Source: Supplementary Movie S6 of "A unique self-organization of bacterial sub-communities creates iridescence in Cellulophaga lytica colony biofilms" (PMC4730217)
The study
The authors examine colonies of the marine bacterium Cellulophaga lytica, some of which show angle-dependent structural colour (iridescence), and use microscopy, image analysis and optical modelling to look for its physical cause.

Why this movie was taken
It is one of a set comparing cells in colonies grown under iridescent and non-iridescent conditions. It shows strain CECT 8139 in an iridescent zone of a colony on cytophaga (CYT) agar; colonies are grown at 25 °C. A 1 cm cube of agar carrying the colony was cut out and inverted on a coverslip. Imaging is time-lapse phase contrast, 100x oil objective, single greyscale panel, no fluorescent marker. One photo every 3 s for 40 s is stated; no clock or scale bar is visible in the frames supplied. Unsure: the file has 42 frames, more than 40 s would need, so it may repeat the sequence, or it may be the Marine Agar movie (S7, 2 x 1 min).

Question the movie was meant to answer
How are the cells arranged in this zone of the colony, and do they move, individually or together, over tens of seconds?

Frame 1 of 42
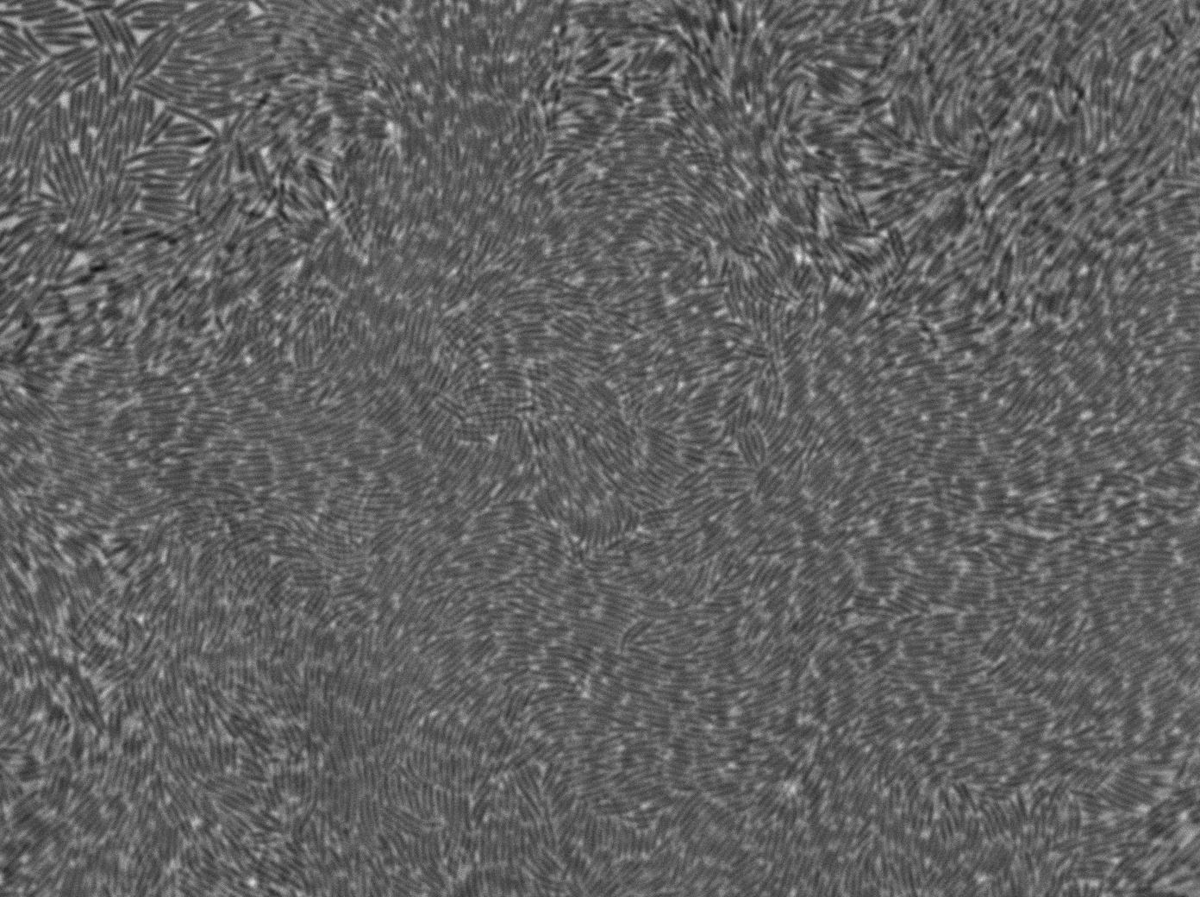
Cellulophaga lytica is a rod-shaped marine member of the Bacteroidetes, and here its cells form a crowded, almost continuous sheet at the colony face pressed against the coverslip. Phase contrast shows the dense cell bodies as dark rods separated by thin, brighter seams of fluid or matrix. Relatives such as Flavobacterium johnsoniae glide without flagella, by driving surface adhesins along the cell body. Growth with lateral packing would align rods, and gliding could either spread that order or disrupt it.

Through the centre and lower part of the field, the rods lie side by side at nearly regular spacing, with their shared direction bending smoothly across many cell lengths. The order is local, like a nematic liquid crystal: small domains meet at abrupt angles, and one corner holds looser bundles with open gaps at their junctions. Coarser, darker rods in the upper areas may lie at a different depth or be tilted, or simply sit at another focus.

Such repeated spacing, if it continues through the depth of the colony, could diffract light and produce angle-dependent colour, but one optical plane cannot show that. A still frame also cannot reveal movement; the following frames will test whether cells glide singly, whether domains shift together, or whether the packing holds still.

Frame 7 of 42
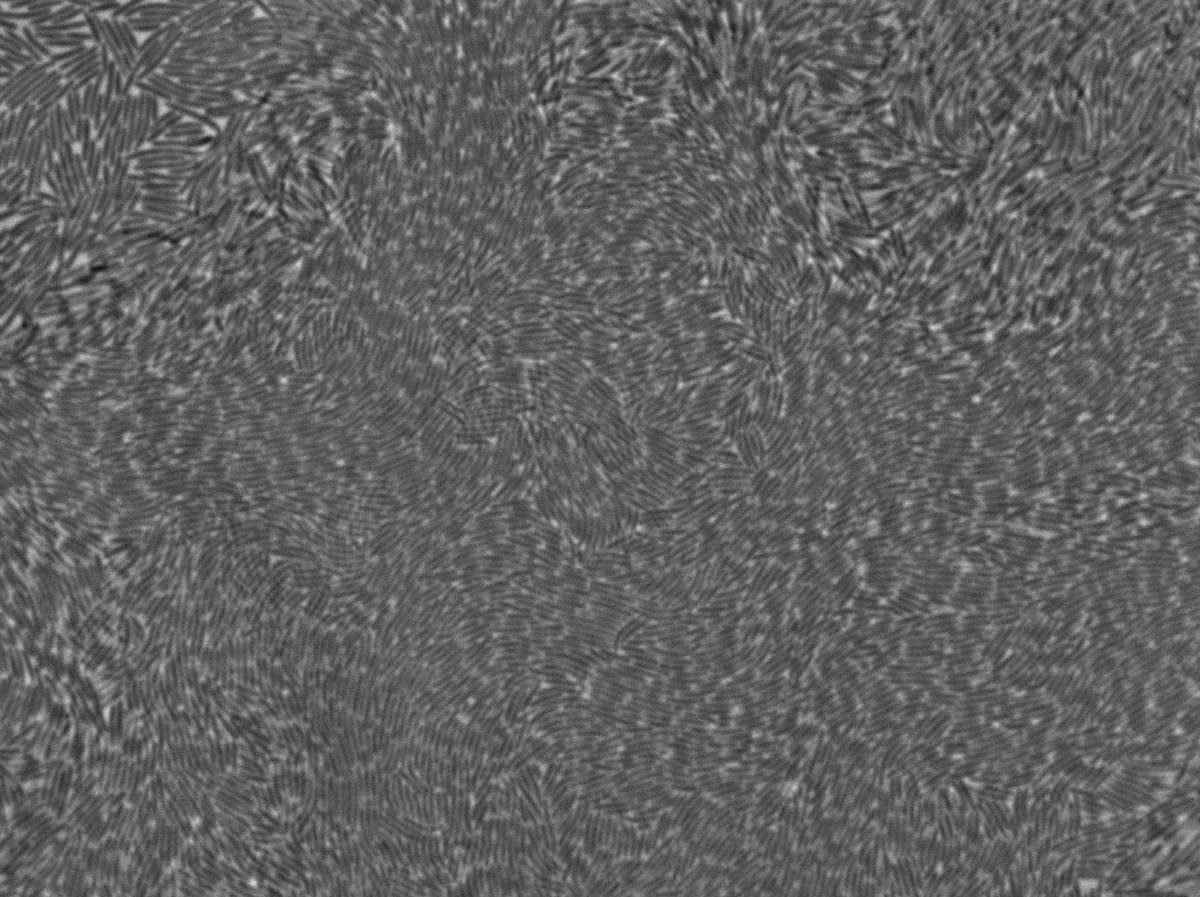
The colony is streaming through itself: rods in winding bands glide slowly past neighbours that stay put. One band runs down the inner side of the loose corner and bends away beneath it. A second passes under the coarser patch with the dark rods, past the small lens-shaped cluster beside the centre and along the underside of the central domain. A third, in the opposite corner from the loose bundles, runs the other way. Such opposed directions rule out a shift of the whole sample.

Over these six intervals (about 6 s if the file spans the stated 40 s, 18 s at the stated 3 s spacing) the bands advance by roughly one rod width. Each band is ten or more rods wide, and its rods travel nearly along their own long axes, as gliding cells would. Because each rod is replaced by another lying the same way, the bends and domain borders look unchanged.

Between the bands the sheet and the lens-shaped cluster hold still. Bright gaps shrink or appear along the coarser patches and in the loose corner, where rods probably slide or tilt individually.

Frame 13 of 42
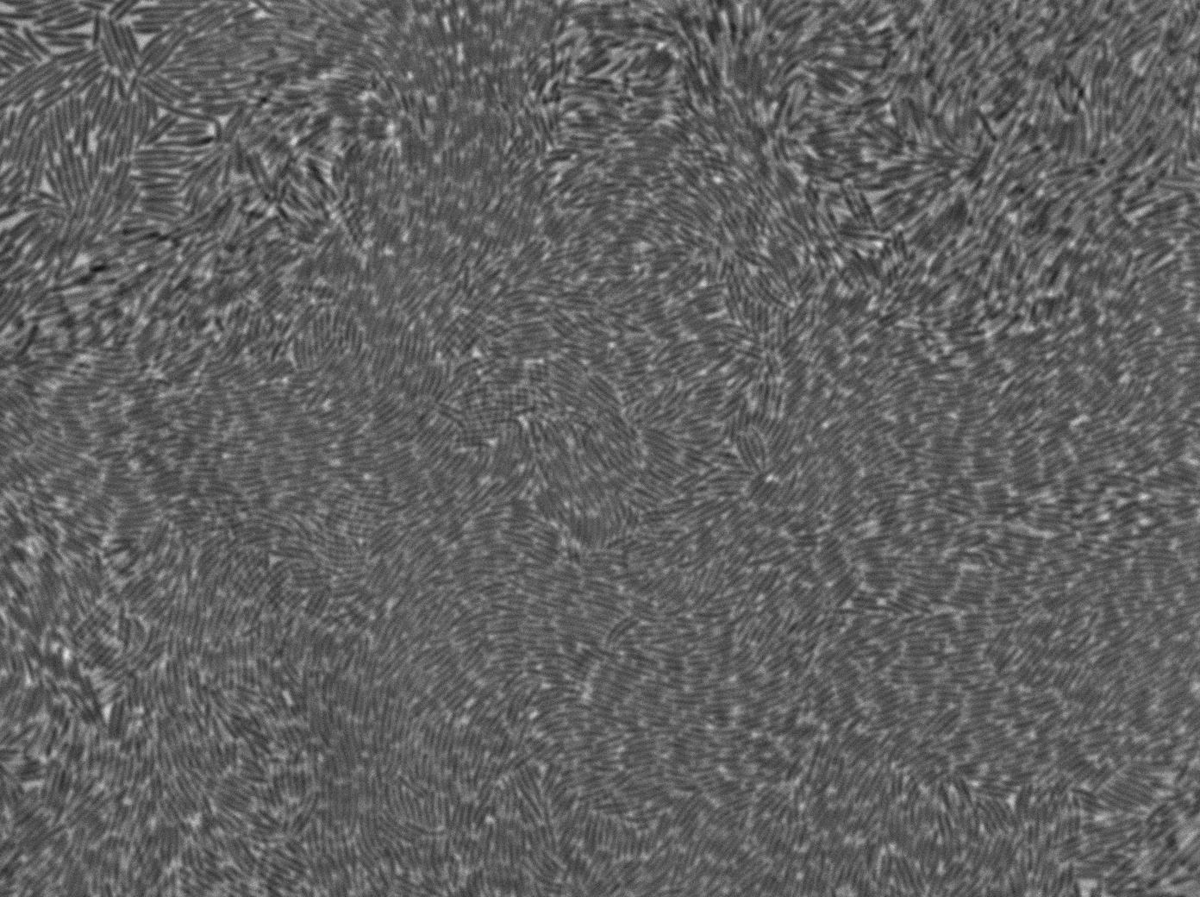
The bands keep flowing in the same directions for another six intervals (about 6 to 18 s, depending on the true spacing), again by about a rod width, while the domains between them hold their alignment. Rods follow one another along the curves of each band, so the colony moves cells without redrawing its pattern. Isolated *Flavobacterium johnsoniae* cells glide at about 1.7 µm per second (PMC8986121). Rods only about half a micrometre wide that advance one width in this time are far slower, probably because crowding and contact with neighbours hold them back.

The lens-shaped cluster sits at the edge of one band and keeps its position, but a bright gap at its lower tip widens through the interval. Cells moving past a fixed cluster could pull such a space open, though a tilt in depth could look the same.

In the loose corner, a long, curved cell outline beside a junction bends further, its end hooking around the gap. It may be one elongated cell or rods joined end to end. Rods nearby regroup around gaps that largely stay put.

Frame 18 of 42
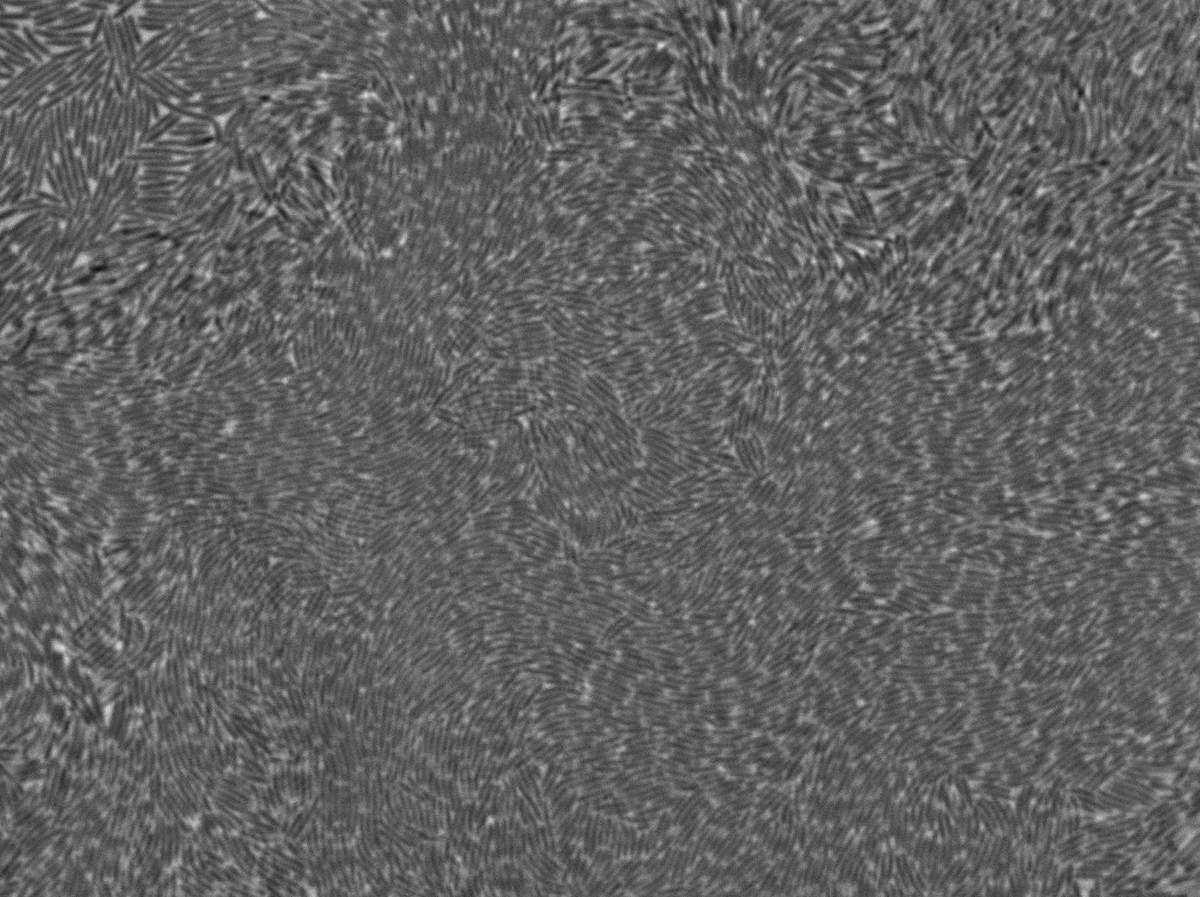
The streaming bands continue without pause or reversal over these five intervals (about 5 to 15 s), while the larger alignment stays as it was. A band that flows steadily beside a still domain has to shear against it, so contacts along its edges must keep changing.

The bright gap at the lower tip of the lens-shaped cluster shrinks from the first interval and is gone by the last, with rods now abutting there. Its opening and closing fits cells moving past a fixed cluster better than one-way settling under the coverslip, though small tilts in depth could look the same.

In the loose corner, a bundle of parallel rods at the star-shaped junction swings by roughly ten degrees as a unit, so small groups can rotate where there is space. Elsewhere, the coarser patch gains a clearer wedge-shaped gap beside its cluster of dark rods, and small bright gaps persist for several frames inside the finely ordered sheet. Local rearrangement is therefore not confined to domain borders.

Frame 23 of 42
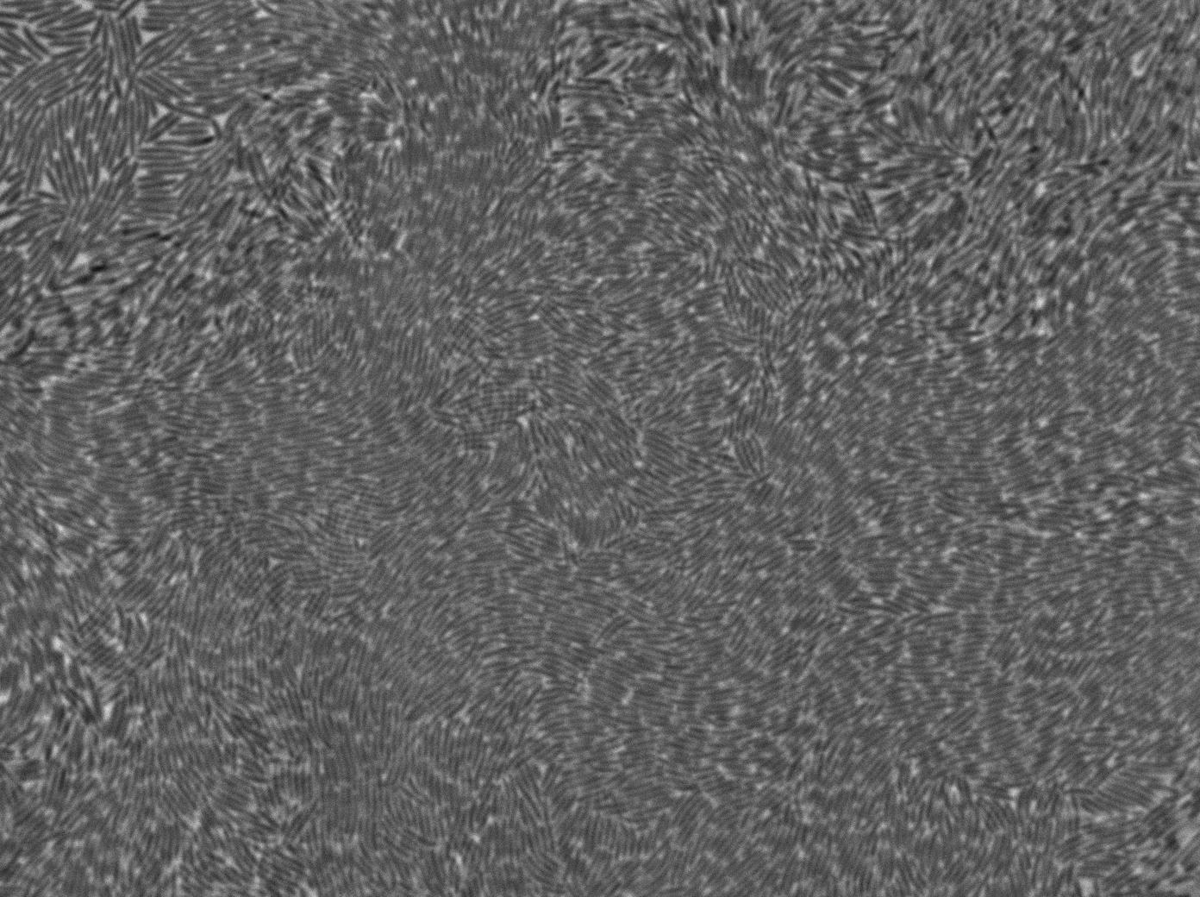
The colony keeps carrying rods along its three bands, at a similar pace and in unchanged directions, over these five intervals (about 5 to 15 s). Flow that follows the rods' own axes lets cells move without breaking the rows, so the array can turn over its cells and still look ordered.

Two small bright gaps inside the ordered sheet, beside the lens-shaped cluster, fade within a few frames, and the surrounding rows look continuous again. The lens-shaped cluster stays in place. Along the edge of the coarser patch, the bright space just below its dark rods dims, while farther along the same edge new bright spots appear about midway through the interval and remain.

Opening and closing at separate sites argues against uniform settling, though rods tilting in depth could produce the same changes. Neighbouring rods probably slide into each vacancy along the rows beside it, so the packing absorbs small defects within seconds. Adhesin-driven gliding is the likeliest cause of the directed flow; the isolated gaps could also reflect passive jostling.

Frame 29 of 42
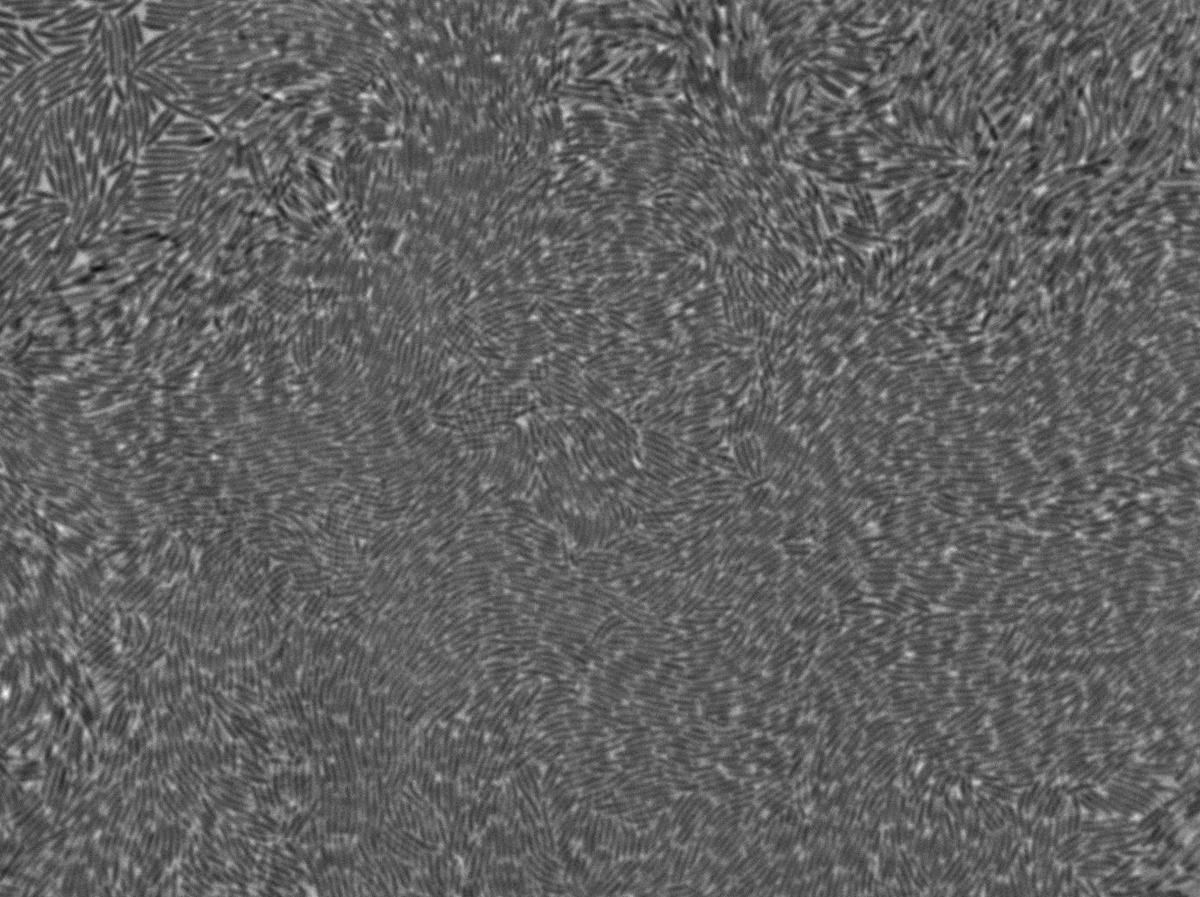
Steady flow and local rearrangement go on side by side: the three bands keep advancing by about another rod width over these six intervals (about 6 to 18 s), while gaps elsewhere open and close in steps. At the lower edge of the coarser patch, next to one band, a bright space between rods persists for four intervals, shrinks sharply over the next one and is gone by the last frame. A rod probably slid or tilted into it, or was pushed by its neighbours.

Space opens elsewhere: dark rods higher in that patch become more sharply separated from their neighbours, and the bright seam along one side of the central domain lengthens. The lens-shaped cluster still holds its place.

Near the centre, a small patch shows cross-hatching, as it has since the start, probably from rods in two layers lying at an angle to one another. If so, alignment within one layer need not carry into the next, which matters for any optical effect built through the colony's depth. The patch lies outside the bands, and it does not move.

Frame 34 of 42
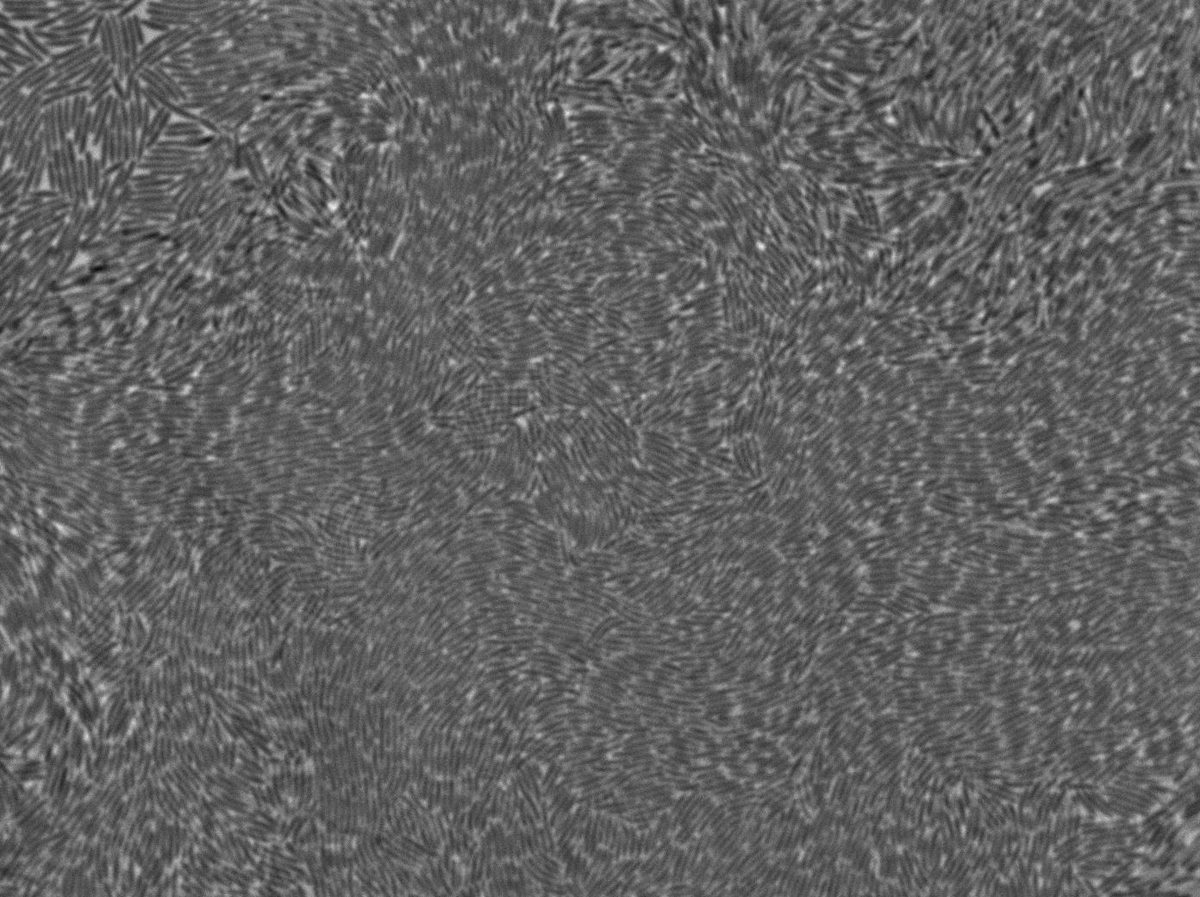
The bands go on streaming through an otherwise anchored sheet for five more intervals (about 5 to 15 s), with no reversal. The still regions between them include the lens-shaped cluster and the cross-hatched patch, which keeps both line directions; that strengthens the reading of two stable, crossed layers rather than a passing disturbance.

The seam along one side of the central domain, which lengthened in the last interval, is now shorter and dimmer as the flanking rods come closer together. That reversal suggests the border relaxes and tightens rather than steadily pulling apart, although rods tilting in depth could look similar.

In the loose corner, rods within one fan-shaped bundle separate, and a bright space among their ends grows distinct. The long, curved outline beside the nearby junction has straightened, so it is flexible and changes shape as its surroundings shift. The larger triangular junctions mostly stay put. Here single rods can be seen to shift against their neighbours, which the dense sheet hides, but the frames cannot show what drives each one.

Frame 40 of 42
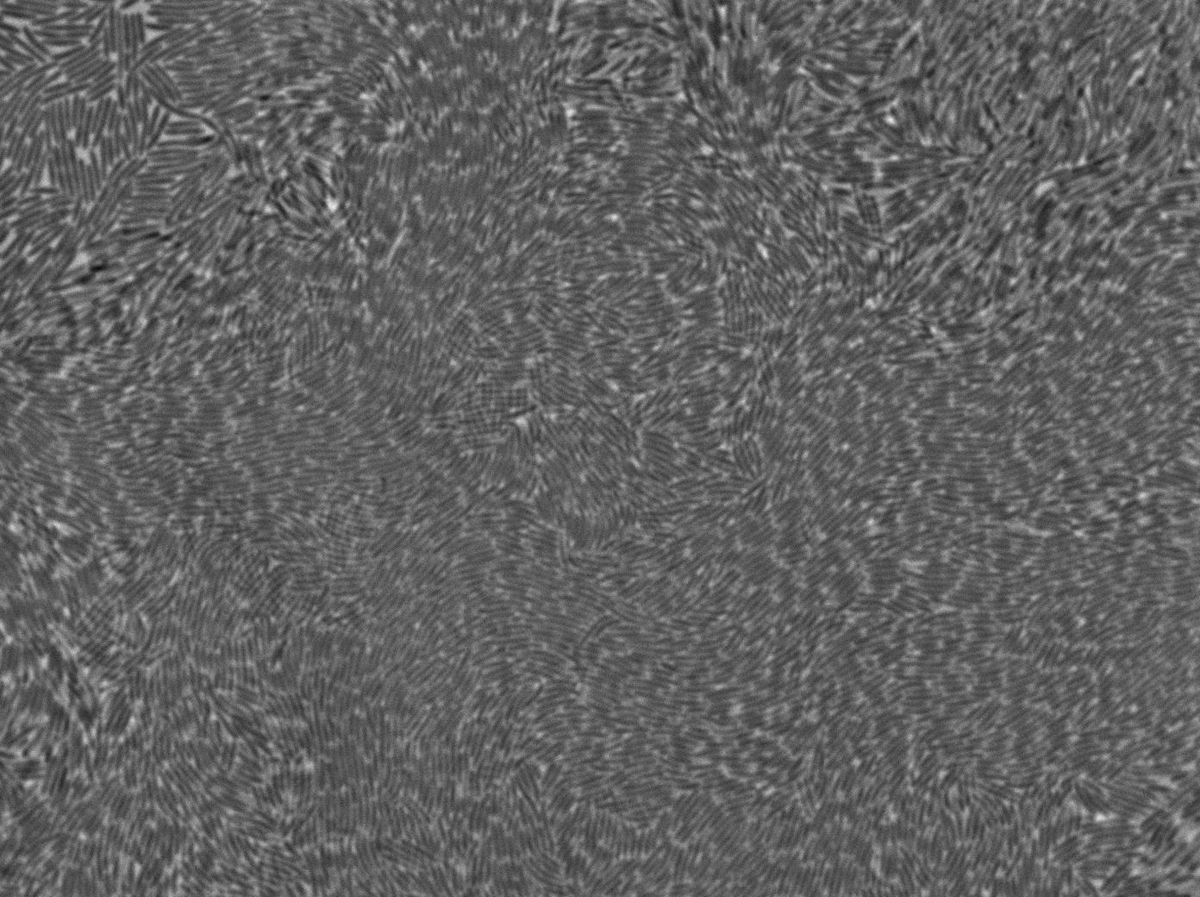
The colony keeps streaming along the same three bands over these six intervals (about 6 to 18 s), so the flow is persistent, while its still domains remain anchored. The lower edge of the coarser patch is remodelled at the same time. A forked seam there fades as the rods beside it come to resemble the finer, more even sheet below, and farther along the edge a bright space opens beside a few dark rods in the first two intervals and persists. Within the patch, rods below a long-lived bright gap become darker and more distinct.

The rods at the fading seam have probably realigned with their neighbours or tilted into the sheet's plane, so the patch border may be negotiable cell by cell. A small change in depth could look the same.

In the loose corner, the bundle at the star-shaped junction stands straighter and a gap opens at its foot, suggesting that some of its rods have slid lengthwise. The long, curved outline now reaches past the dark rods at its end, so it has probably advanced along the gap or aligned with a further cell.

